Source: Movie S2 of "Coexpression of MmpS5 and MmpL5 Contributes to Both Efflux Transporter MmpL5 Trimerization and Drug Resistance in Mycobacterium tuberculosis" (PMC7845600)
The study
The authors tag MmpL5, an inner membrane transporter of Mycobacterium tuberculosis, with GFP, express it in Mycobacterium bovis BCG, and image it at the single-molecule level to ask what the membrane fusion protein MmpS5, encoded in the same operon, does for MmpL5.

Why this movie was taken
It is the condition without MmpS5, to be compared with a companion movie of cells that also express MmpS5. The strain is NNB001, a BCG strain lacking BCG_0727 (a putative transcriptional regulator), mmpS5 and mmpL5, carrying an integrated plasmid that expresses MmpL5-GFP from the hsp60 promoter. Live cells lie on a poly-lysine-coated coverslip and are viewed by TIRF microscopy, which lights up only the part near the glass. Single grey-scale panel; bright signal is MmpL5-GFP fluorescence. Recorded at 30 frames per second (33 ms per frame); 200 frames, so about 6.6 s if all frames were kept. No clock is printed. Scale bar 1 µm.

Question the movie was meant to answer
How do MmpL5-GFP foci behave over time in the inner membrane when MmpS5 is absent?

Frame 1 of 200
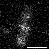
The subject is a single BCG rod and MmpL5, a transporter of the RND superfamily in its inner membrane. From other work, RND pumps use the proton gradient to drive their substrates outward, and MmpL5 with MmpS5 exports siderophores, which the bacterium uses to scavenge iron, and drugs such as bedaquiline and clofazimine. Structures suggest that three MmpL5 molecules build a coiled-coil tube through the periplasm, with MmpS5 supporting the trimer (PMC12501195, PMC12346298). A tube threaded through the cell wall should be slowed or anchored, whereas MmpL5 without its partner might drift through the lipid bilayer. This strain makes MmpL5-GFP without MmpS5, so the movie tests how the transporter moves alone.

At the start, MmpL5-GFP is spread unevenly along the glass-facing membrane of a rod about 2 µm long. It is densest around the middle and toward one end, while a separate bright focus sits in the sparser opposite half. The crowded foci could each hold one or several transporters, and neighbours overlap at this resolution; the finest mesh-like texture is probably noise shaped by image processing, as similar grain lies outside the cell. One frame cannot show whether these foci are mobile or fixed.

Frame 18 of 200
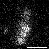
Over about half a second, MmpL5-GFP keeps its coarse layout while its fine pattern changes, and the whole glass-facing membrane becomes brighter. The transporter stays enriched at the dense end. On one flank of the middle it gathers into a compact patch that loosens and re-forms within about 0.1 µm, so this site refills rather than emptying for good. The lone focus in the sparse half dims within about 0.1 s, but weaker signal keeps returning near its place. After about 0.35 s the total signal climbs, ending nearly half above its starting level.

Repeated refilling of the same sites would suit mobile pumps that visit places where they linger, though parts of the membrane lying closer to the glass would also look favoured. Sliding along the visible membrane cannot raise the total. Pumps arriving from the sides of the rod, GFP recovering from a dark state, or membrane approaching the glass could do so.

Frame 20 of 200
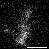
MmpL5-GFP in the middle of the rod behaves as a loose, fluctuating population. The flank patch, roughly 0.25 µm across, gathers again within 33 ms, then about half of its signal is gone one frame later. The densely labelled end dims and recovers over the same interval, so the brightest signal now lies between the middle and that end, while the sparse half still shows only weak foci. The cell as a whole also loses about a quarter of its signal.

Drifting could explain part of this. MmpL5 has 12 membrane helices (PMC12501195), and the mobile fraction of a 12-helix transporter in another bacterium diffuses at about 0.4 µm²/s (PMC6120080), enough to carry a pump 0.15–0.2 µm in one frame. The loss of total signal needs something more, such as pumps moving around the rod out of the TIRF field, or GFP going dark. The middle enrichment is less steady than its overall persistence suggested, though a one-frame dip does not rule out a favoured site there.

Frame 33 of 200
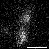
MmpL5-GFP now forms two fluctuating populations along the rod, one in the densely labelled end and one in the opposite half, with the middle mostly weaker between them. Over about 0.4 s the brighter population gathers, spreads and regathers, its densest part shifting back and forth by roughly 0.15 µm with no steady direction. The other population brightens, becomes diffuse, then regathers somewhat closer to the middle. It keeps returning, so I was wrong to treat that half as holding only weak foci, and the middle is not a lasting enrichment.

A faint spot outside the cell flickers but stays in place, so stage drift is unlikely to explain these shifts. Without MmpS5, the transporters are probably wandering locally in the bilayer, at a speed plausible for a large membrane protein. The recurring dense zones might be regions where MmpL5 lingers, but overlapping foci, GFP blinking and noise could also shift their apparent centres, so individual pumps cannot be tracked here.

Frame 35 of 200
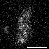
MmpL5-GFP loses its two-population arrangement within about 67 ms and becomes spread along most of the rod. The population in the less dense half loosens first, then signal fills the middle as the densely labelled end weakens, leaving its brightest part nearer the pole. The gap I described between the populations was therefore transient, which argues against two fixed domains confining the transporter. Total signal is about the same before and after, so the change looks more like redistribution than loss.

At the 0.4 µm²/s reported for a mobile 12-helix transporter elsewhere, a pump would move about 0.2 µm along the cell in this time, enough to fill much of the middle from both sides. Photon noise and GFP dark states could add to it. A small bright focus in the middle appears in two successive frames, about 0.1 µm apart. That step would suit one unanchored MmpL5 drifting in the bilayer without MmpS5, but two unrelated foci would look the same. The faint spot outside the cell stays in place, so stage drift remains unlikely.

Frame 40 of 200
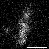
MmpL5-GFP parts into two populations again and then refills the middle of the rod, all within about 0.17 s. One population regathers at the dense end. The other condenses for about 0.1 s into a compact patch on one flank of the cell, just beyond the middle and nearer to it than the earlier patch in the opposite half. A band of signal then bridges the gap, and one frame later the middle is among the brightest parts of the cell. The gap is recurrent, so I made too much of its loss as evidence against preferred regions, although their edges clearly do not hold.

Refilling a gap of roughly 0.3 µm in 67 ms would need diffusion of about 0.7 µm²/s, faster than the 0.4 reported for a mobile 12-helix transporter elsewhere. Total signal also rises by about a fifth as the gap fills, so some of the filling probably comes from GFP brightening or from pumps entering the TIRF field. The spot outside the cell changes shape but not place or mean brightness, showing how much photon noise alone can reshape a faint signal.

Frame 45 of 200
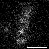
A patch of MmpL5-GFP persists long enough here to follow, and it moves along the membrane as an unanchored transporter would. Signal filling the middle of the rod condenses within 33 ms into a patch about 0.25 µm across. Over the next 0.13 s its brightest part shifts about 0.3 µm toward the densely labelled end, in uneven steps of roughly 0.06–0.16 µm with some sideways wander. The middle thins behind it, while a separate population stays near the pole. That population and the faint spot outside the cell hold their places, so whole-cell or stage movement is unlikely.

If this is one object, its steps imply diffusion of very roughly 0.08 µm²/s, between the nearly immobile and the 0.4 µm²/s populations reported for a 12-helix transporter in another bacterium (PMC6120080). Four steps in one general direction can arise by chance and do not show transport. The patch changes shape each frame and outshines the single spot beside the cell two- to threefold, so it is probably several overlapping GFPs, and brightness changes among neighbours could mimic some of the motion.

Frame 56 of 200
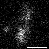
MmpL5-GFP keeps redistributing without a lasting direction. The patch I followed toward the densely labelled end turns back: it loosens within about 67 ms, then condenses brightly about 0.15 µm nearer the middle at 0.1 s before fading. The earlier run therefore looks like chance rather than transport. A different patch, on one flank just beyond the middle, stays within about 0.05 µm for roughly 0.25 s and then is gone within 67 ms. It lies where a compact patch gathered about 0.3 s earlier. A pump moving freely at 0.08 µm²/s would wander nearly 0.3 µm in that time, so MmpL5 probably lingers at this place, although successive molecules could occupy it in turn.

Over the last 0.13 s, the bright signal at the dense end spreads back from the pole, its brightest part shifting about 0.3 µm toward the middle and filling the gap between the two populations seen there earlier. Local wandering of several unanchored transporters probably explains this reversal. The spot outside the cell stays put, which argues against stage drift.

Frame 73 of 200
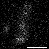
MmpL5-GFP gathers into its brightest compact population so far, just short of the dense end, within 67 ms of the previous view. Total cell signal rises only slightly meanwhile, so transporters probably converge there rather than merely brighten. At its peak the population is about four times as bright as the single spot beside the cell, so it probably holds several GFPs. It shifts about 0.2 µm toward the pole, stays compact until about 0.2 s, then thins over roughly 0.17 s until the opposite half carries the brightest patch. A compact patch is back at the dense end 0.1 s later, but after another 0.1 s signal is weak along the whole rod, brightest nearer the pole.

Gathering and thinning would suit unanchored pumps meeting and dispersing in the bilayer, without MmpS5 to hold them. The final dimming is not dispersal alone: the cell has lost over 40% of its signal since the peak, while the spot outside keeps its brightness. That argues against a focus or illumination change, and leaves bleaching, GFP dark states or pumps leaving the TIRF field.

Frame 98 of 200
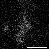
MmpL5-GFP regathers and disperses again over about 0.8 s, but with fewer fluorescent molecules. The cell recovers about 60% in brightness by 0.2 s, as the transporter re-forms a compact population at the dense end, which becomes the brightest part of the cell about 0.27 s in. Compact patches then also appear on the flank of the middle and in the opposite half. At about 0.37 s total signal drops by more than a quarter in one frame and stays near this lower level. By then the dense end has dimmed, and a separate patch lies in the middle, about 0.4 µm away. This patch stays within roughly 0.1 µm and is brighter 0.17 s later, then loosens into a diffuse band extending to the dense end.

If one cluster made that jump along the cell, its diffusion would be about 0.6 µm²/s, so two populations changing brightness are at least as likely. The rebound shows that the earlier dimming was partly reversible, while the later sustained loss is probably bleaching. The spot outside the cell shows no matching change in brightness. Chance meetings of mobile pumps fit better than a fixed assembly.

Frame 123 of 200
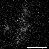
MmpL5-GFP keeps gathering and loosening over about 0.8 s, now in three recurring places: the middle, the dense end and the opposite half. The dense end condenses first, within 33 ms, and a compact patch forms on the flank of the middle within 0.13 s. This gives way to a bright population at the dense end 0.13 s later, and signal in the middle then reappears repeatedly near its first site, with a dim lull between. The opposite half gains a patch that stays within about 0.1 µm for some 0.3 s. At the end all three are weak and diffuse.

One cluster crossing the 0.4 µm from middle to dense end in 0.13 s would need about 0.6 µm²/s, above the 0.4 reported for a mobile 12-helix transporter elsewhere, so separate populations probably fluctuate. Repeated returns suggest preferred sites, so I was too quick to dismiss the middle. These could be membrane regions where pumps linger without MmpS5, or places where the envelope sits nearest the glass. In the lull the cell loses about a third of its signal and regains it within 0.1 s, while the spot outside stays clear. A focus change is therefore unlikely, and GFP dark states or pumps passing out of the TIRF field fit better.

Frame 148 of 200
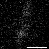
MmpL5-GFP regathers almost at once from the weak, diffuse state I last described, so that state was partly a momentary dispersal, although the population of fluorescent molecules is still shrinking. Within 0.13 s the dense end carries a broad, bright population and the opposite half a smaller one, with sparser membrane between. Over the next 0.27 s the brighter population shifts about 0.2 µm toward the middle, a step needing roughly 0.07 µm²/s if it is one group, close to my estimate from the patch followed earlier. It then loosens into a diffuse band, with weak signal near the pole, before a compact patch re-forms at the dense end. Signal in the opposite half fades and returns near the same place, so exchange in the bilayer around favoured regions still fits. Mean cell signal declines by about a quarter over the interval, as progressive bleaching would produce.

The spot outside the cell, steady until now, disappears between one frame and the next at about 0.27 s and does not come back, while the dense end remains bright. A focus change is therefore unlikely. A single downward step is what bleaching of one GFP, or detachment from the glass, would produce.

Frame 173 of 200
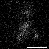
MmpL5-GFP returns to the dense end through most of about 0.7 s, before the middle becomes the brightest part of the cell. The population is not continuous: it thins at times, shifts within roughly 0.2 µm, spreads toward the middle at 0.4 s, then regathers with a bright focus near the pole. As it spreads, total cell signal rises by over two-thirds within about 0.17 s and then falls back, so GFP-bearing pumps probably enter and leave the TIRF field, or recover from dark states, as well as sliding along the rod. Freely diffusing pumps at about 0.1 µm²/s would spread nearly 0.4 µm in 0.7 s, so the region may retain MmpL5, or the pole may limit escape while molecules exchange. Stronger TIRF excitation there could give the same recurrence.

The opposite half weakens and regathers into the brightest patch, then a middle patch appears within 67 ms. Moving one cluster there from the dense end, about 0.6 µm away, would need over 2 µm²/s, so partial dispersal from both sides plus brightness changes is likelier.

A second spot, on the other side of the cell from the one lost earlier, flashes briefly near the start and is clear again at the end. It is a different object, so the first spot's loss stands.

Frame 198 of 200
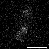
MmpL5-GFP is still redistributing, and no focus has settled permanently, but the transporter keeps coming back to one site on the flank of the middle. Within 0.13 s the population there loosens while the dense end brightens. A compact patch returns to the middle 0.13 s later. The signal becomes diffuse, with more in the opposite half, until at about 0.53 s a bright patch forms again on the same flank, within about 0.1 µm of the first two. MmpL5-GFP finally regathers at the dense end, briefly in the opposite half, and then about 0.4 µm nearer the middle. Such fast exchanges fit separate pumps appearing and dispersing at favoured places better than one cluster travelling between them.

The second spot beside the cell nearly vanishes, flickers, and is bright again in the same place about 0.7 s later, before shrinking to a point. If it is an immobile fluorophore, blinking can mimic loss and regathering. The first spot, however, shone steadily for over 4 s and then ended in one step, so GFP-like signals here do not always blink, and my diffusion estimates remain rough.

Short-lived foci recurring at a few sites suit MmpL5 that is mobile without MmpS5 yet pauses at some places.

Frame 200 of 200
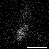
In the last 67 ms, MmpL5-GFP brightens and then spreads back toward the dense end, so the regathering nearer the middle did not last. The transporter condenses within one frame into a compact, bright population between the middle and that end. One frame later it is dimmer and spread over about 0.6 µm of membrane toward the pole. The opposite half loses its weak patch, leaving diffuse signal. Total cell signal jumps by about half as the population forms, more than photon noise should give, so the patch cannot be made only from molecules already visible.

The brightest region shifts about 0.2–0.25 µm overall. For one cluster, that would need roughly 0.3–0.5 µm²/s, near the 0.4 reported for the mobile fraction of a 12-helix transporter elsewhere. Drift is therefore possible, but weaker MmpL5-GFP already lay along this stretch, and the jump in total signal means pumps entering the TIRF field or GFP recovering from a dark state probably contribute.

The recording thus closes without a fixed focus: MmpL5 without MmpS5 appears mobile, though it often recurs near one end and at a few other sites. These frames alone cannot separate retention there from uneven TIRF illumination.

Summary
MmpL5 is an inner-membrane RND-family pump; in other work, it exports siderophores and drugs with MmpS5. Here MmpL5-GFP, without MmpS5, gathers and disperses throughout the recording in one BCG rod about 2 µm long. It begins (0 s) densest around the middle and one end, but by 1.1 s it is spread along most of the rod. Between about 1.3 and 1.5 s, a patch shifts about 0.3 µm toward the dense end, then turns back. At about 1.9 s the brightest cluster of the recording forms just short of the dense end and disperses within about 0.25 s. Compact patches keep returning to three sites: the dense end, one flank of the middle and one place in the opposite half. Mean cell signal falls by about 60%, mostly between 2 and 5 s, as bleaching would produce, with brief rises and dips on top. At the close, a population lies between the middle and dense end. Unanchored pumps wandering, pausing at favoured sites and passing in and out of the TIRF field could produce this, with GFP dark states and noise contributing.

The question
Without MmpS5, MmpL5-GFP foci are short-lived and appear mobile, with no sustained direction and none fixed throughout. Frames 40–45 show the best candidate movement, frames 45–48 its reversal, and frames 56–64 the largest gathering and its dispersal. Frames 1, 35, 57, 148 and 200 show the changing distribution. Overlapping foci prevent reliable single-pump tracking, and the rough 0.08 µm²/s estimate rests on one patch. The companion movies support an effect of MmpS5: after 0.33 s, the fluorescence pattern here keeps about 63% of its frame-to-frame correlation, against 87% and 92% in two cells with MmpS5, and whole-cell signal varies about twice as much between frames (13% against 7%). That agrees with the proposal, from structures, that the MmpL5–MmpS5 trimer spans the envelope and moves little, while MmpL5 without it can diffuse (PMC12346298). With one cell per condition, this is suggestive only.

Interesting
1. MmpL5-GFP returns to three sites that persist through all 6.6 s, in about 108, 80 and 66 of 200 frames against a typical 20 elsewhere in the cell. Pumps may pause there, perhaps in a membrane domain; in M. tuberculosis an inner-membrane domain forms subpolar and sidewall patches (PMC12802322). Confidence is moderate for the recurrence and low for the cause, because uneven distance from the glass could favour these places. Co-image a domain marker and a uniform membrane label in many cells.

2. A patch on one flank stays within about 0.05 µm for roughly 0.25 s (frames 45–52), at a site also occupied in frames 35–38, and is then rarely seen again. Some pumps may pause by binding the envelope or another protein even without MmpS5. Confidence is low. Sparse HaloTag labelling and dwell-time analysis, with fixed cells as an immobile control, would test this.

3. A spot beside the cell shines steadily for 4.3 s, then vanishes in one frame (frames 130–131) and never returns; a second, intermittent spot appears on the other side (frames 151, 173, 193–194). The first behaves like a single immobile fluorophore. If it is one GFP, the visible cell holds roughly 17 at first and about 7 at the end, only a few pumps if each is a trimer. Confidence is low, because the spot's identity is unknown and depth in the TIRF field changes brightness. Image purified GFP on the same glass, and cells without GFP.

